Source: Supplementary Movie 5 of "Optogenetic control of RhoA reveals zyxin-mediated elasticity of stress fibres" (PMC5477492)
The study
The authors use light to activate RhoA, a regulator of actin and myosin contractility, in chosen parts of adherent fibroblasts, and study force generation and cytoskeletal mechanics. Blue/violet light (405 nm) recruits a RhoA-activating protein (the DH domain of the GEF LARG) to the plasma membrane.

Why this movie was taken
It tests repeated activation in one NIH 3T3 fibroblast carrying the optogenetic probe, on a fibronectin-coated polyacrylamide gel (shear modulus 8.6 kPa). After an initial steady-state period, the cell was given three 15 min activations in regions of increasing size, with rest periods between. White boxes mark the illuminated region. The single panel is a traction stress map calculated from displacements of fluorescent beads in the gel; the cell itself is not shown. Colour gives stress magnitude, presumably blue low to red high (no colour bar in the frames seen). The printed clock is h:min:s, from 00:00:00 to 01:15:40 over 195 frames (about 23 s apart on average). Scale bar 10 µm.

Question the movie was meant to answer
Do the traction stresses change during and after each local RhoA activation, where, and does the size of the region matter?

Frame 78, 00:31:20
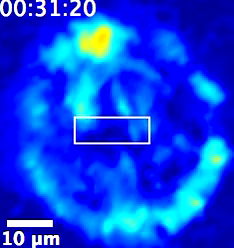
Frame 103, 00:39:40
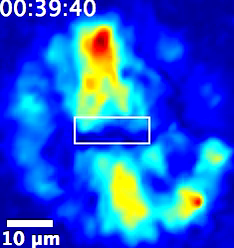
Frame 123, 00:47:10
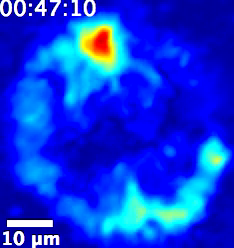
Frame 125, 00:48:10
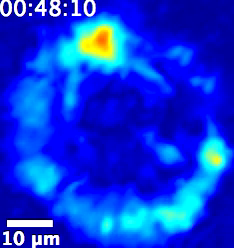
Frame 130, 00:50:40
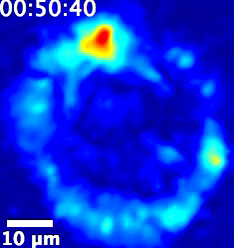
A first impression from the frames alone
The distant upper margin first dips and then surges, in both larger activations. Seen: in the second activation the upper-margin peak is smaller at 33:20-35:00 than at 31:20, then climbs strongly by 37:00. In the third it drops slightly by 54:50-56:50 and then climbs to the top of the map by 1:00:10. Inner tracks load within the first minute or so both times. The notes treat the third dip as temporary, but not the repeat. Inference: inner adhesions in series may take the first pull and slacken the outer fibre segment, and load reaches the margin when they slip, when fibres shorten further or when the margin adhesion reinforces. Slow spread of active RhoA could explain the surge but less easily the dip.

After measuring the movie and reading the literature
Far edge briefly slackens, then pulls harder
In one cell made to contract across its middle with light, in two of three activations the outermost part of the far edge lost about a tenth of its pull for a few minutes while pull appeared nearer the light, and only after four to six minutes did that edge surge.

What is missing comes first: without bead data, an adhesion marker or a RhoA sensor in this cell, the cause cannot be tested. The pattern comes from one margin of one cell, in two activations, and the one other traction movie opened does not repeat it.

The first reader saw the far upper margin dip and then surge in both larger RhoA activations. The surge is plain in both. The dip is real in the pixels but narrower than described. Next to the lit box, stress rises within 20-60 seconds. At the far margin a brief small rise is followed by a trough at 2-2.5 minutes and a strong climb from 4-5.5 minutes. The outermost band averages 9.5% below its pre-light level both times, and the peak falls 13% in the third activation but 2% in the second. The inward side of the same cluster gains, so the whole cluster loses nothing (+1.3%, +9.2%). Stress shifts about a micrometre towards the light. This partly meets the reader's own refuting condition. The comparison with ordinary fluctuation is weak, since few dark windows were long enough.

Could inner adhesions take the first pull and then slip? A last check found one event in favour: in the second activation an inner-left site loses 13% of its stress just as the margin turns up. In the third it keeps rising. One of two cannot decide it. The slackening step is mechanically awkward, because pulling an inner point towards the box should stretch, not relax, a passive outer segment. I favour a redistribution of active pull towards the lit zone. Signals of the GEF and, in two of three regions quoted, myosin light chain fall away from the box and partly or fully recover in other cells, but bleaching and fibre movement contribute. The lower margin rises with the upper one, clearly in the second activation and weakly in the third. Adhesion sliding, slow drift and reconstruction effects remain open. Against any general rule, the right-hand spot in the third activation loads at once, and Movie 4's distal sites unload slowly and never surge.

The paper describes peripheral stress as rising immediately, shows only late maps for this cell, and plots one adhesion elsewhere that declines. The nearest published result I opened, PMC10511242, already reports traction loss away from the light in single epithelial cells. What is left is the reversal of that loss into a surge, seen here in two events in one cell.

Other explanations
1. First reader's series-fibre idea (about 18%, raised after the last check). For: in the second activation the inner-left track drops 0.385 to 0.334 (-13%) between 34:40 and 35:20, exactly as the margin turns up; it is the largest two-frame fall of that track in the lit frames of activations two and three. That is what a slip and hand-over would look like. Against: 1 of 2 only; in the third activation the same track keeps rising (0.720 to 0.759) as the margin surges, and the inner region as a whole shows only a small dip in the second (0.439 to 0.425). The slackening half also has the wrong sign: drawing a passive inner point towards the box stretches the outer segment, so it needs lost active tension or a yielding outer anchor (inference).

2. Inward slide or partial slip of the margin adhesion (about 17%). For: only the outermost side loses stress and the centre moves about 1 µm inward; Suppl. Fig. 2 shows that adhesions in this system can rupture under light. Against: no adhesion marker here; neighbouring rim sites also fall.

3. Slow drift of an evolving margin (about 13%). For: in the first dark rest the peak rises from about 0.42 to 0.65; margin falls and regains after light-off; mean dip is tiny. Against: same timing and side of the cluster twice.

4. Traction reconstruction artefact (about 12%). Regularised Fourier traction cytometry was used. Against: outside background steady at about 0.035-0.045; right spot sharpens in the frames in which the upper peak falls. Not excluded without beads.

Colour clipping cannot explain an unsaturated dip, but hides the full size of the surge.

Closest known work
PMC10511242 (opened): nearest. In single MDCK cells on H patterns, RhoA activation of one half raised traction locally and lowered it in the non-activated half, with F-actin shifting to the lit side; negative coupling and acute fluidisation proposed. Same: traction loss away from the light. Differs: epithelial cells, a sustained decline that continues after light, half-cell energy. Left as new: reversal of the loss into a surge within one activation, and the gradient inside one margin cluster.
PMC5477492 (source, opened): peripheral rise reported; one declining adhesion plotted; no dip then surge.
PMC5309899 (opened by keyword): local RhoA activation raises traction; no biphasic margin in the passages read.
PMC2917357 (search abstract only): fluidisation then resolidification after external stretch; a lead for a two-phase response.
PMC9989885, PMC11217342 (search abstracts only): whole-cell activation; microtubule-triggered adhesion sliding.

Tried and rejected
- Whole-cluster mean: no dip (+1.3%, +9.2%), so 'the margin loses force' is too strong.
- Standard jet inversion gave false plateaus near 0.65 and 0.90; replaced.
- Rim-wide dip in every activation: rejected; the ring mean fell clearly only in the first (0.150 to 0.127) and rose in the third.
- Clean dark-only null: only one window.
- My earlier statement that no inner site gives way before the surge: withdrawn; the inner-left track does in 1 of 2.
- My earlier use of Movie 4 as a repeat: narrowed; its unloading is slow and lacks the surge.
- Movie 6 viewed only for flow direction.

